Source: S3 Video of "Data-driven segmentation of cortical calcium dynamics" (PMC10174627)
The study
The authors film calcium signals through the intact skull of awake, head-fixed mice (postnatal day 21-22) on a rotating disk, without direct stimulation. They use independent component analysis to separate neural signals from artifacts (blood vessels, movement) and to divide the cortical surface into patches called domains.

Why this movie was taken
It shows one recording before and after reduction to one time course per domain. Neurons express the calcium sensor GCaMP6s (Snap25 promoter). Left: movie rebuilt after artifact removal, with domain borders in black. Right: "mosaic movie", each domain filled with its mean signal at that moment. Colour is ΔF/F, from -0.17 (violet) to 0.38 (red); black is outside the analysed area, which covers the cortical hemispheres and olfactory bulbs (presumably the small upper pair). Real-time 1-minute excerpt; recordings analysed at 10 frames per second, about 6.9 µm per original pixel. No clock or scale bar. How the whole-field mean was treated is not stated for this movie.

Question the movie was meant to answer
Where and when does the calcium signal change across the surface, and how does the domain-averaged version compare with the filtered movie?

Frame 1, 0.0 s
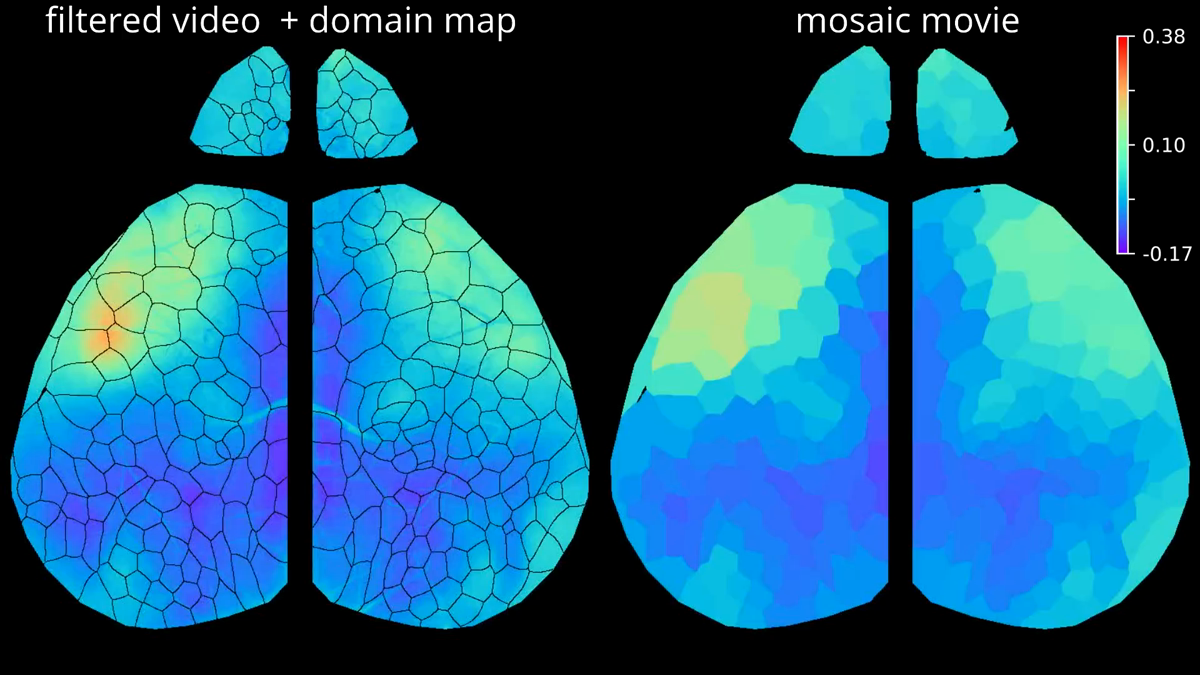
The dorsal cortex of this awake mouse is a sheet of excitatory and inhibitory neurons, linked locally, across the callosum and with the thalamus. Snap25-driven GCaMP6s reports the calcium that enters these neurons when they fire or receive input. Through the skull, each point pools many cell bodies and much neuropil, probably mostly from upper layers. Because GCaMP6s in other work rises over a few hundred milliseconds and decays more slowly, each frame blurs roughly the last second of activity. With no stimulus given, the recording probes spontaneous and behaviour-linked activity, and whether one time course per domain can capture it.

At this moment anterolateral cortex is active in both hemispheres, but unequally: one side has a focus near 0.25 ΔF/F, probably in frontal-lateral motor or orofacial somatosensory cortex, while its partner is only mildly raised. Medial and much of posterior cortex, likely including retrosplenial and visual areas, lies below baseline, meaning relatively less activity rather than proven inhibition. The olfactory bulbs are intermediate. Face or limb movement could drive this pattern, but behaviour is not shown. The mosaic keeps this layout but flattens the focus, and loses a thin arc across the midline that is probably residual vessel signal.

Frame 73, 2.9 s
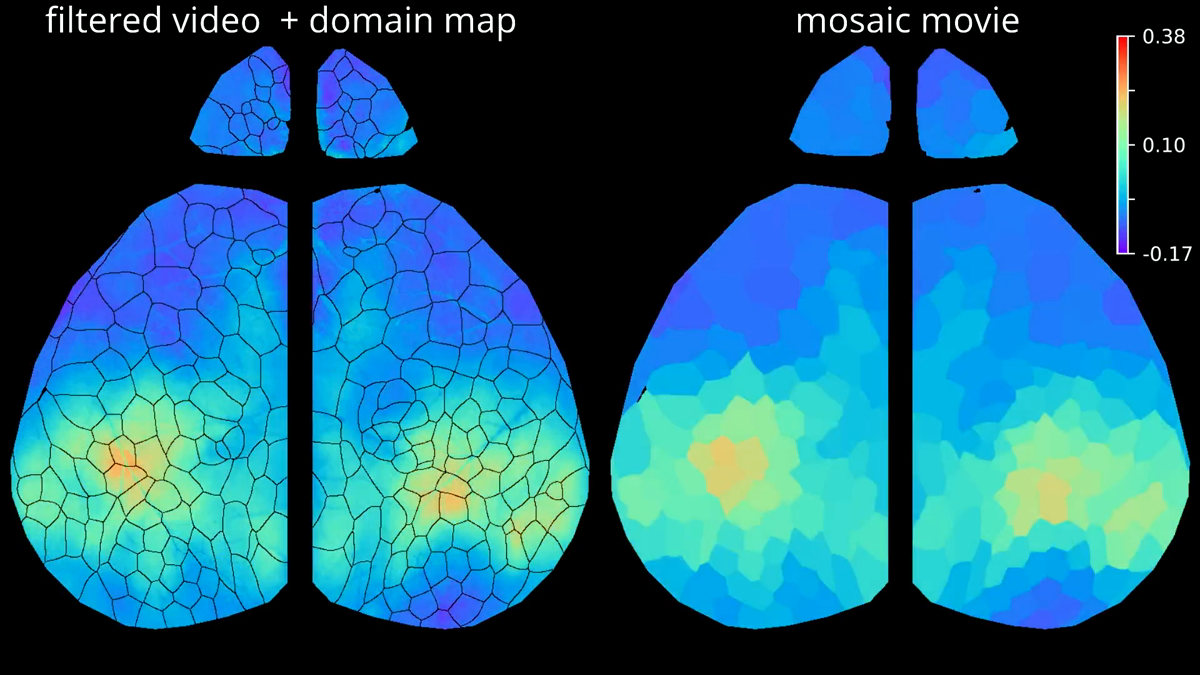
Activity moves from frontal to posterior cortex in both hemispheres over about three seconds, in separate steps. The lopsided anterolateral focus evens out, with the other side briefly stronger, and the peak shifts to the frontal poles, probably secondary motor cortex, at 1.1-1.6 s. Posterior cortex, likely visual, is lowest at about 1.0-1.2 s. The frontal signal collapses within half a second.

A first posterior response then appears at 2.0-2.2 s, stronger in one visual area (about 0.17 against 0.05 ΔF/F), with activity in both probable retrosplenial areas. It fades by 2.4 s, weak frontolateral activity returns, and only at 2.8 s do paired foci near 0.25 appear, probably in parietal, posterior barrel or higher visual areas, as frontal cortex falls below baseline.

The nearly flat map at 2.4 s favours one network dropping out and another switching on over a steadily travelling wave. Callosal links or shared thalamic and arousal drive could pair the hemispheres; a movement is also possible. The mosaic's whole-field mean stays almost constant, so part of its front-back seesaw is arithmetic, but the filtered movie, which keeps fast whole-field changes, shows the same sequence. The mosaic preserves the foci, slightly lowering their peaks.

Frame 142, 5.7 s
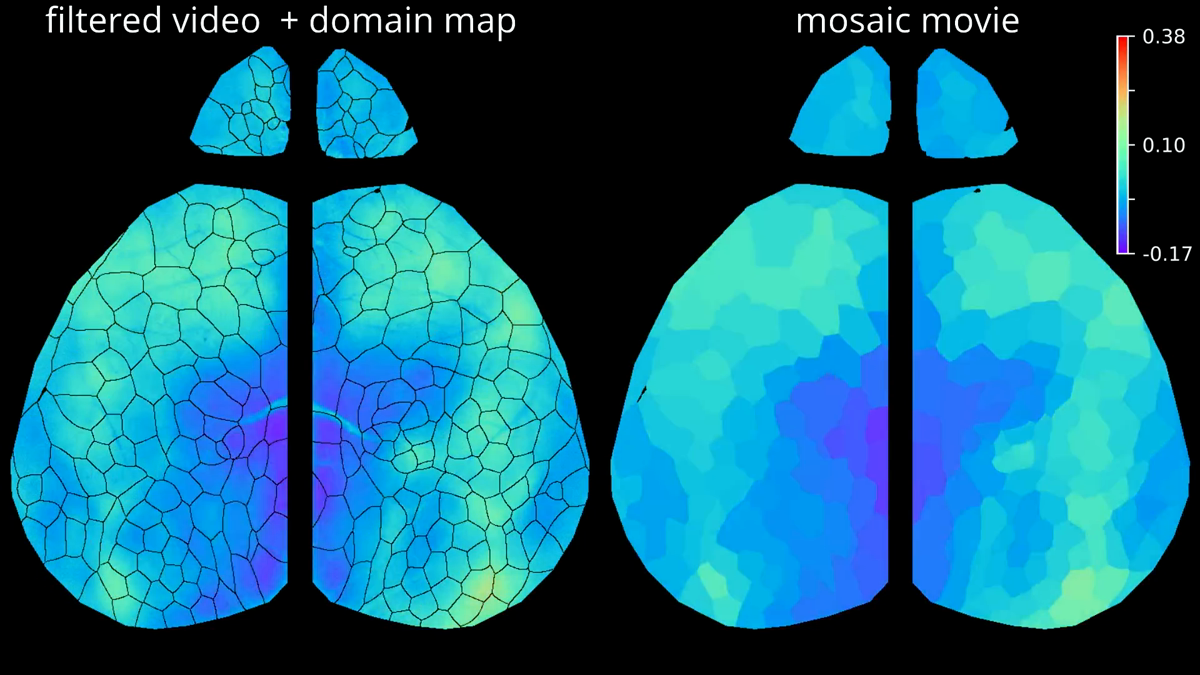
Posterior cortex fires in two pulses split by brief whole-field drops, then the network flips. The first foci fade and almost the whole cortex sinks by 3.0-3.1 s. Both probable visual areas and retrosplenial cortex then surge from 3.4 s, peaking together at 3.7 s (about 0.3 ΔF/F in each visual area). At 4.0 s they collapse by about 0.25 within one sample. A second posterior pulse, more parietal and lateral, peaks at 4.3-4.4 s, while frontolateral cortex stays at the bottom of the scale and a medial frontal strip rises on both sides.

Frontolateral cortex then rebounds by 4.6-4.7 s, medial cortex (likely retrosplenial and medial motor) falls to the bottom by 4.8-5.0 s, and only one occipital pole stays strong. Weak posterior activity follows at 5.2 s and a mild frontal-lateral state at 5.7 s.

This suggests alternation between bilateral network states, perhaps set by thalamocortical drive, arousal or movement. The 4.0 s fall looks faster than GCaMP6s decay would readily allow; about half of it is a drop of the whole-field mean and is absent from the mosaic. The midline arc stands out when medial cortex is low, fitting residual vessel signal; the mosaic averages it away and trims the focal peaks.

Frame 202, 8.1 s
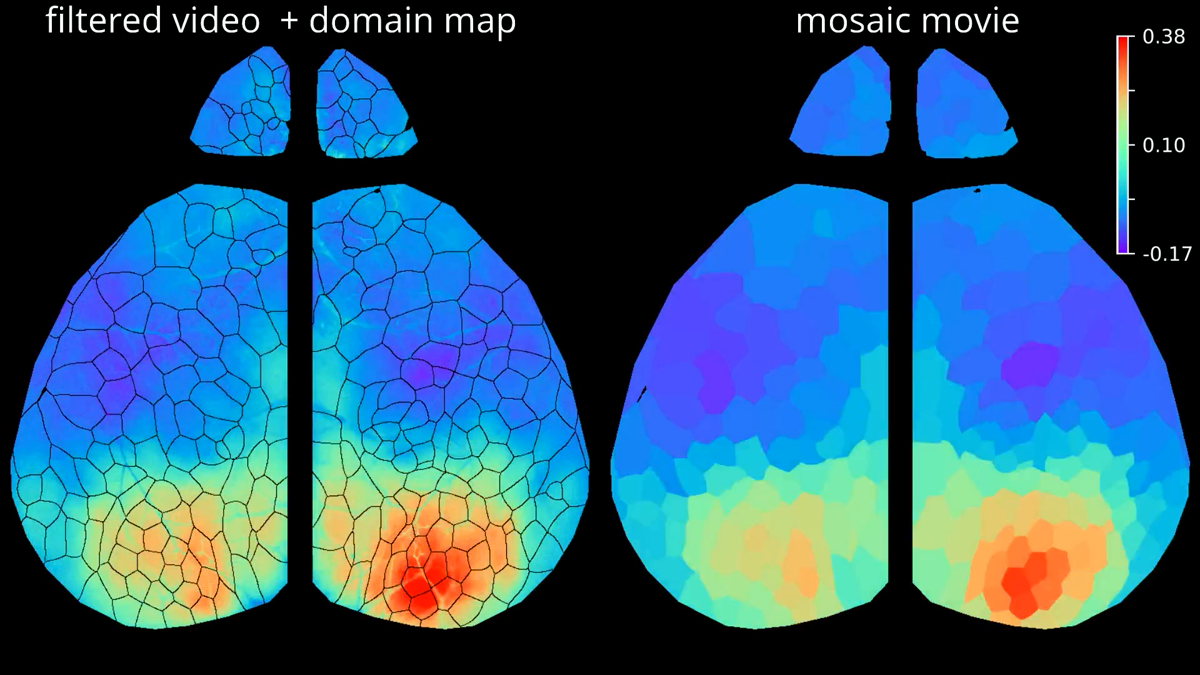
Cortical activity passes through frontal, sensorimotor, one-sided visual and medial patterns before a strong bilateral posterior event. At 5.9-6.1 s paired medial frontal foci and lateral foci, perhaps barrel cortex, are active. By 6.5 s these give way to compact, mirrored central foci, probably limb somatosensory or motor cortex, while posterior cortex is at the bottom of the scale. Running or a posture change could explain this, but behaviour is not shown.

At 7.0 s one probable visual area flares alone to about 0.35 ΔF/F while its partner stays near zero, and at 7.3 s the hemispheres still disagree, so callosal or shared drive does not lock them together. In other mice too, activity is less bilateral in monocular visual cortex than near the midline (PMC6510533). Both medial posterior strips, likely retrosplenial, then rise together to about 0.24 at 7.6 s. After a dip, both visual areas surge by 8.1 s, to roughly 0.31 on one side and 0.22 on the other, with frontolateral cortex low. These maps make a simple two-state alternation too narrow a reading.

The mosaic reads higher almost everywhere at 6.5 s and lower at 6.9 s. Its whole-field mean stays almost constant while the filtered movie's swings from about -0.06 to +0.02.

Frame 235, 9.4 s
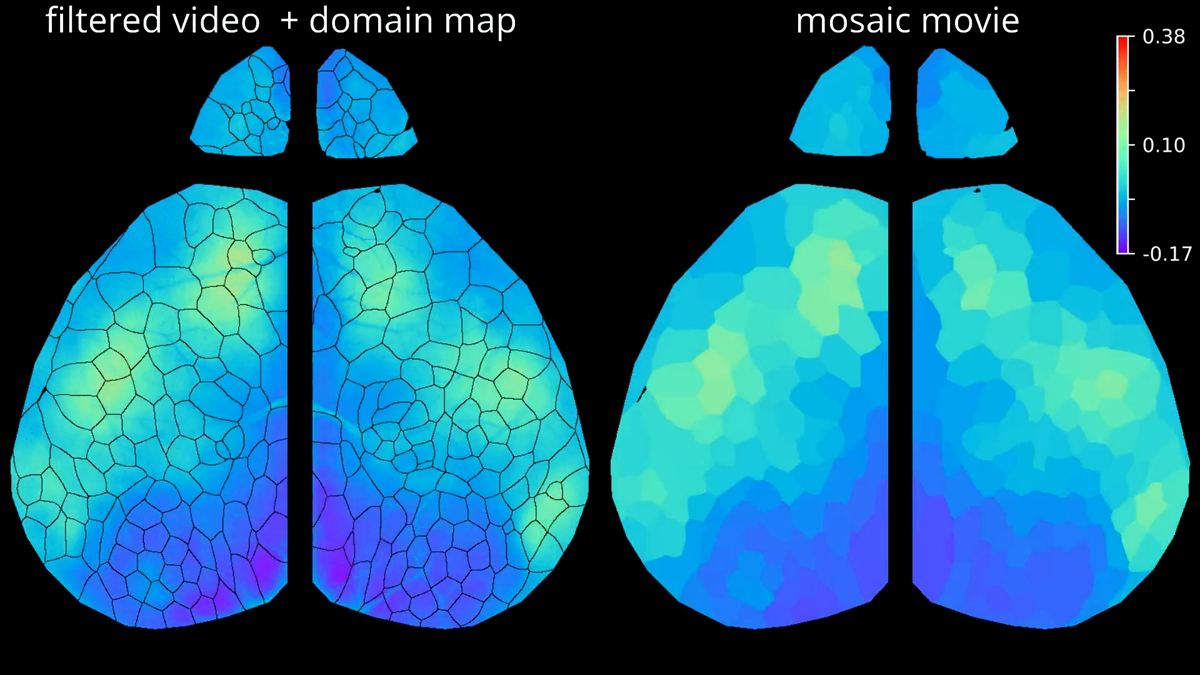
Activity shifts from probable visual cortex through a parietal stage to frontal and lateral cortex in both hemispheres. The posterior event weakens by 8.3 s, but by 8.5 s the previously weaker hemisphere flares to about 0.25 ΔF/F, so the lead changes sides. A frontolateral band brightens weakly on both sides at the same time, from about -0.10 to near zero. Both visual areas fall sharply by 8.8 s, when posterior medial cortex, likely retrosplenial, also drops. At 9.0-9.1 s a mirrored band, probably parietal and adjoining somatosensory cortex, reaches about 0.1 while the occipital poles dim. By 9.4 s paired medial frontal and lateral foci (perhaps secondary motor and barrel cortex) rise together, and posterior cortex is low.

The intermediate band makes a relay more plausible here than at the earlier front-back switch. However, visual activity has already gone when the band peaks and frontal cortex was already weakly active at 8.5 s, so staggered thalamic or arousal drive fits as well as a forward wave. The 9.4 s map resembles 6.1 s; in other mice, whisking co-activates motor and barrel cortex, but whisking is not shown.

The mosaic keeps this order; its bulbs read higher at 8.3 s because the whole-field mean dips then.

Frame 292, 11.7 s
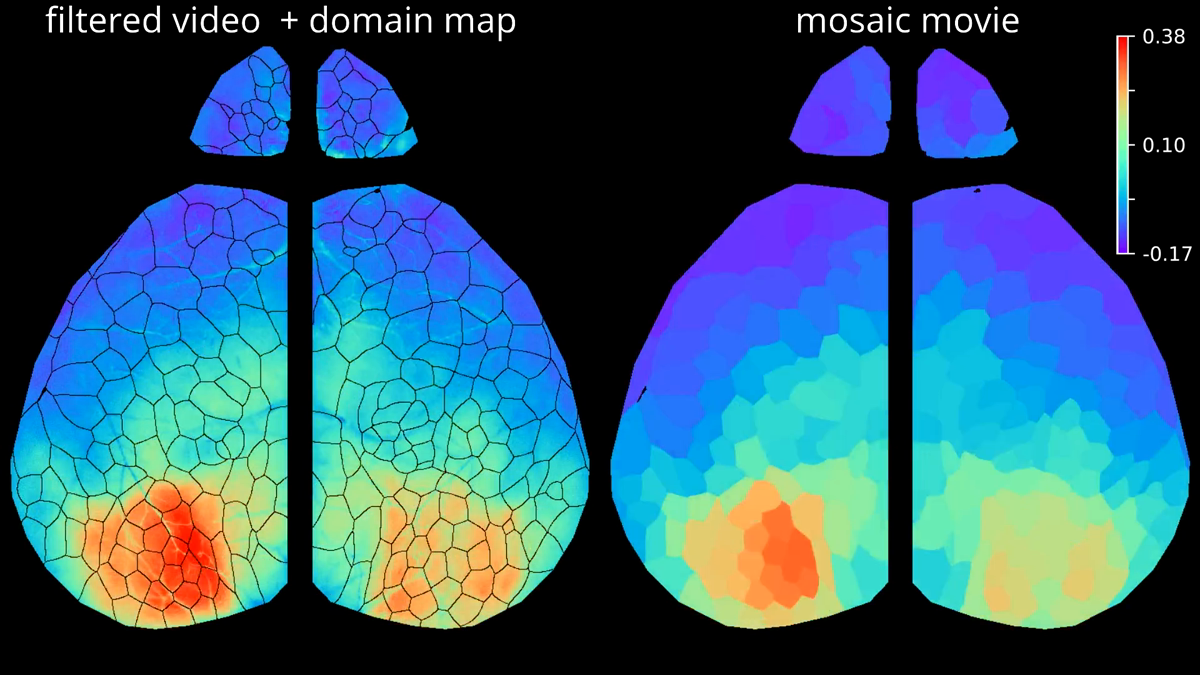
Visual cortex produces two surges, first in one hemisphere and then in both, separated by a whole-field trough. The frontal-lateral pattern fades while posterior medial cortex, likely retrosplenial, falls to the bottom of the scale at about 9.7 s; weak paired parietal foci remain at 10.0 s. At 10.3-10.6 s one probable visual area, just before the lowest patch on the map, flares to about 0.33 ΔF/F with a weaker lateral, perhaps barrel, focus, while its partner stays below baseline. That favours local or one-sided thalamic drive over global arousal alone. The flare fades over about 0.4 s, and by 10.9 s almost the whole cortex lies low. Both visual areas then rise together at 11.2 s and peak at 11.5 s, when the other hemisphere leads (about 0.35 against 0.27), as frontal cortex sinks.

The midline arc varies less than half as much as the cortex beside it, and the authors' artifact movie shows a vessel there, supporting residual vessel signal.

The mosaic keeps both surges but reads lower at 10.5 s and higher at 10.9 s even in the bulbs, because the filtered whole-field mean swings from about +0.05 to -0.09 while the mosaic's stays flat.

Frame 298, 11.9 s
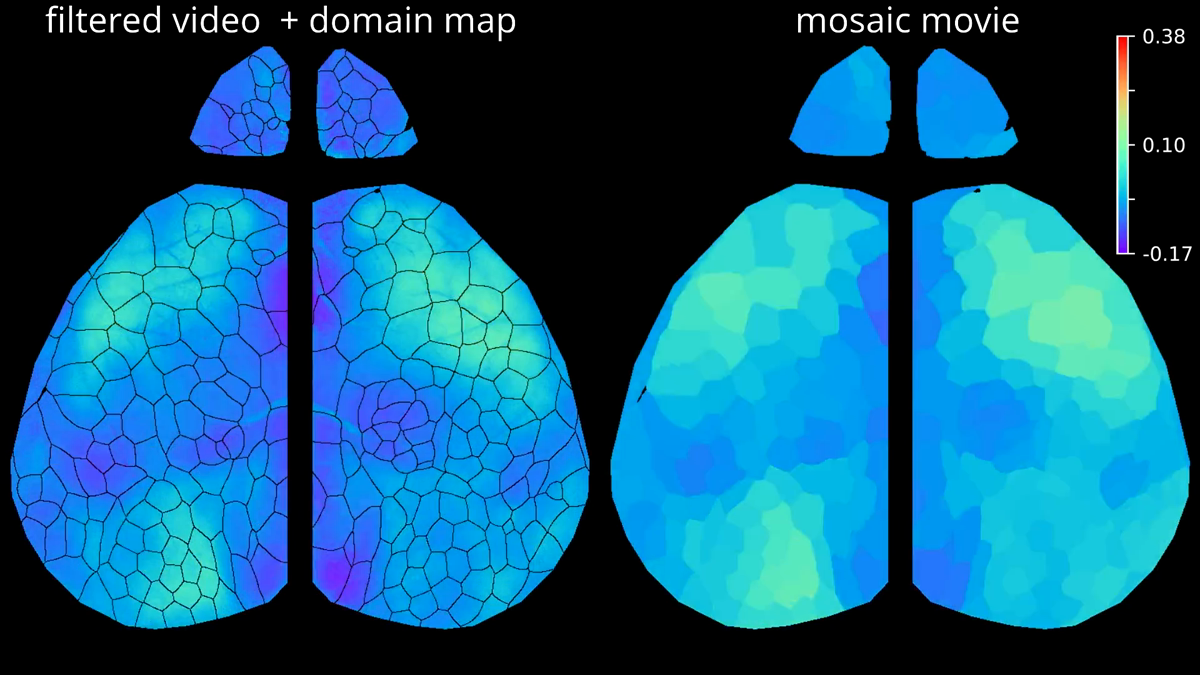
The visual surge collapses and frontolateral cortex takes over within about 0.2 s. In the first 0.1 s or so, the leading visual area falls from about 0.32 to 0.05 ΔF/F and its partner from about 0.22 to baseline, while retrosplenial, parietal and limb-related cortex drop too. Frontolateral cortex, probably motor and orofacial somatosensory, rises from about -0.07 to slightly above baseline on both sides, and the remaining visual focus fades further. The stronger frontal response lies opposite that focus, so the hemispheres share a transition but not its amplitude. No active band crosses parietal cortex, favouring a network switch over a forward wave; a movement-linked switch is possible.

Part of the fall is shared by the whole field, whose mean drops by roughly 0.08 at the first step. The mosaic lacks that change, yet its visual focus still falls by about 0.18, faster than GCaMP6s decay alone would readily allow. Removal of slower signals by the authors' processing or residual movement may sharpen it. Frontal cortex rises against the falling mean, so that rise is not made by the mean.

The mosaic keeps the switch, but its bulbs rise while the filtered bulbs barely change, because its mean is held nearly constant.

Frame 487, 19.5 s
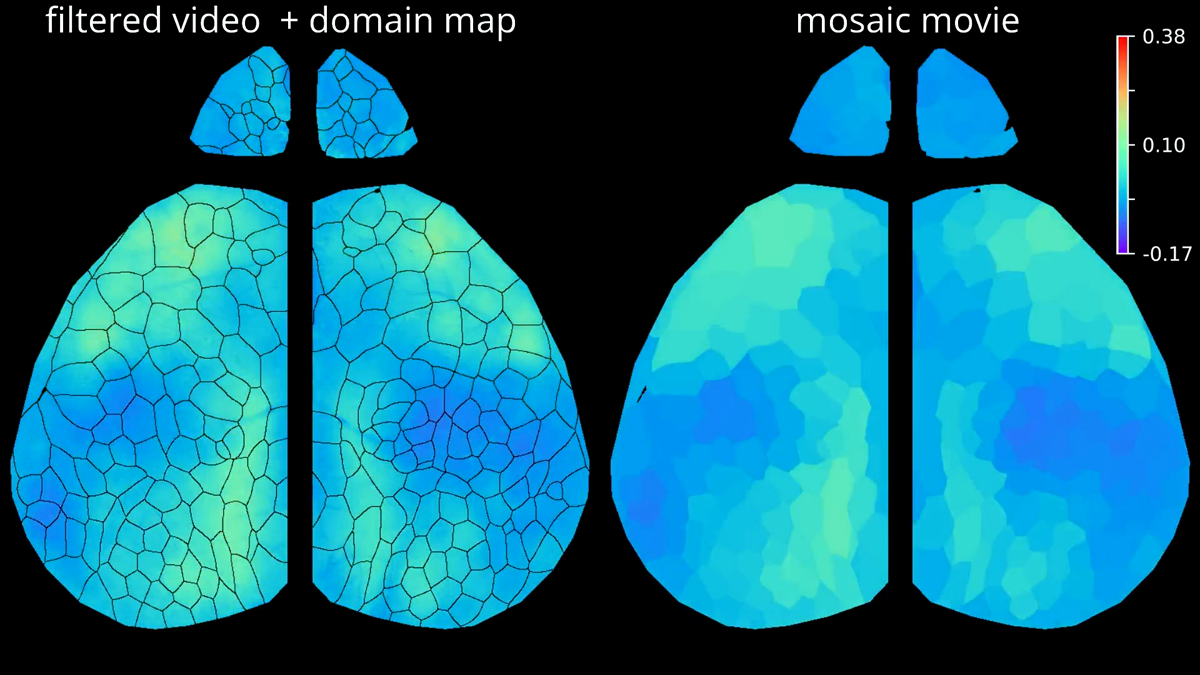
Cortical activity cycles repeatedly through visual, somatosensory, frontal and mixed states, ending with frontal and posterior medial cortex active together. Both visual areas rise again at 12.2 s, then mirrored lateral and central patches, probably barrel and limb cortex, take over at 13.0 s, and retrosplenial cortex falls to the bottom of the scale by 13.3 s. One visual area alone reactivates at 13.8 s and both reach about 0.25-0.3 ΔF/F at 14.3 s. One occipital pole is active alone at 15.2-15.6 s. Both visual areas are deeply low at 16.2 s under active frontolateral cortex, and at 17.0 s both surge unequally (about 0.35 against 0.21). At 18.4 s the other hemisphere's parietal-visual cortex peaks near 0.3 with a much weaker partner. Shared drive with variable gain, plus one-sided input, could produce this.

By 18.7 s a medial-parietal state surrounds low central patches. At 19.3-19.5 s paired strips beside the midline, probably lateral retrosplenial and medial visual cortex, join frontolateral cortex while somatosensory cortex is low. Frontal and posterior activity are therefore not obligatory opposites. Behaviour or arousal may select these combinations.

The mosaic keeps each map, reading higher at 18.2 s, bulbs included, as its nearly constant mean requires.

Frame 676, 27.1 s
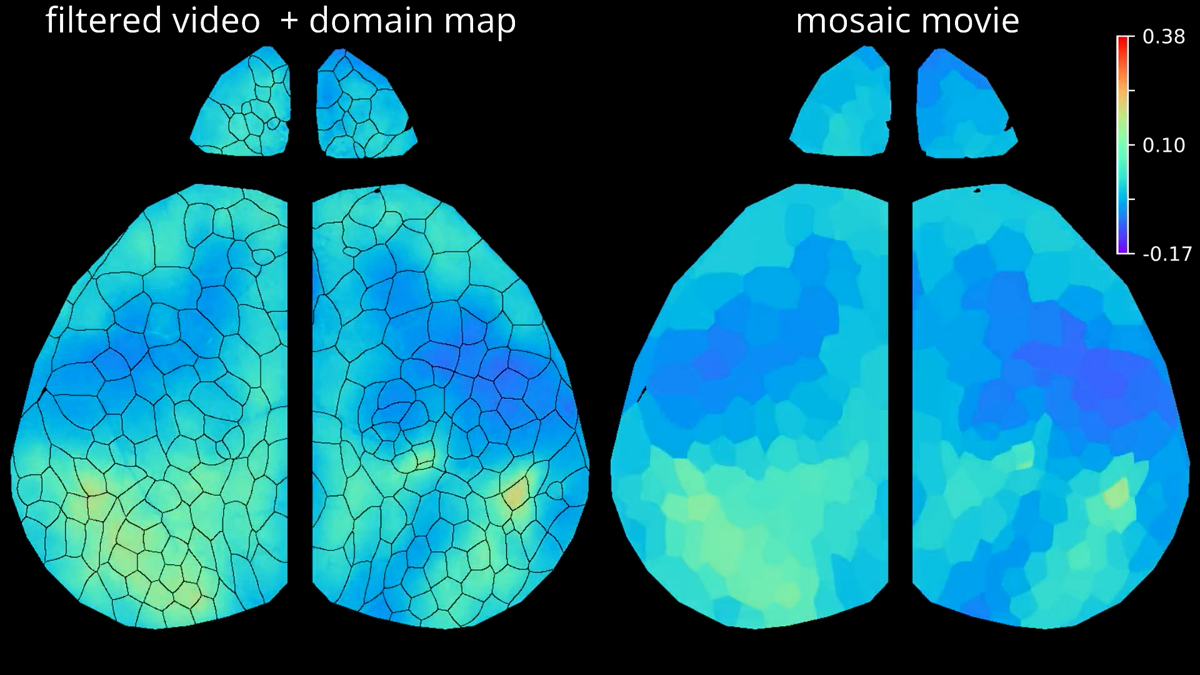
Cortical activity becomes strongly lateralised, and the leading side changes more than once. At 20.2 s frontolateral cortex is active on both sides while retrosplenial cortex is at the bottom of the scale; by 20.8 s only a mild version remains. From 21.4 to 21.8 s one hemisphere leads in lateral, parietal and probable limb cortex. At 22.2-22.7 s the opposite visual area takes the lead (about 0.2 ΔF/F against 0.05). The first hemisphere then dominates again from about 22.8 to 25.1 s, in frontal and lateral cortex and then in a posterolateral focus, while its partner's occipital pole sits at the bottom of the scale. One-sided sensory or thalamic drive, or an asymmetric movement, could bias each episode despite callosal links.

The balance reverses at 25.4 s, when the follower's visual area flares to about 0.25. By 25.6-25.9 s posterior cortex in the former leader collapses while lateral cortex is active on both sides. In other imaging, blood flow rising after activity absorbs fluorescence, so this trough may be partly haemodynamic. Both parietal-lateral regions recover at 26.3 s, and at 27.1 s the former follower has broad posterior activity, while its partner keeps compact foci.

The mosaic retains even these foci, supporting the domain borders there, and reads higher at 25.8 s because the whole-field mean is low.

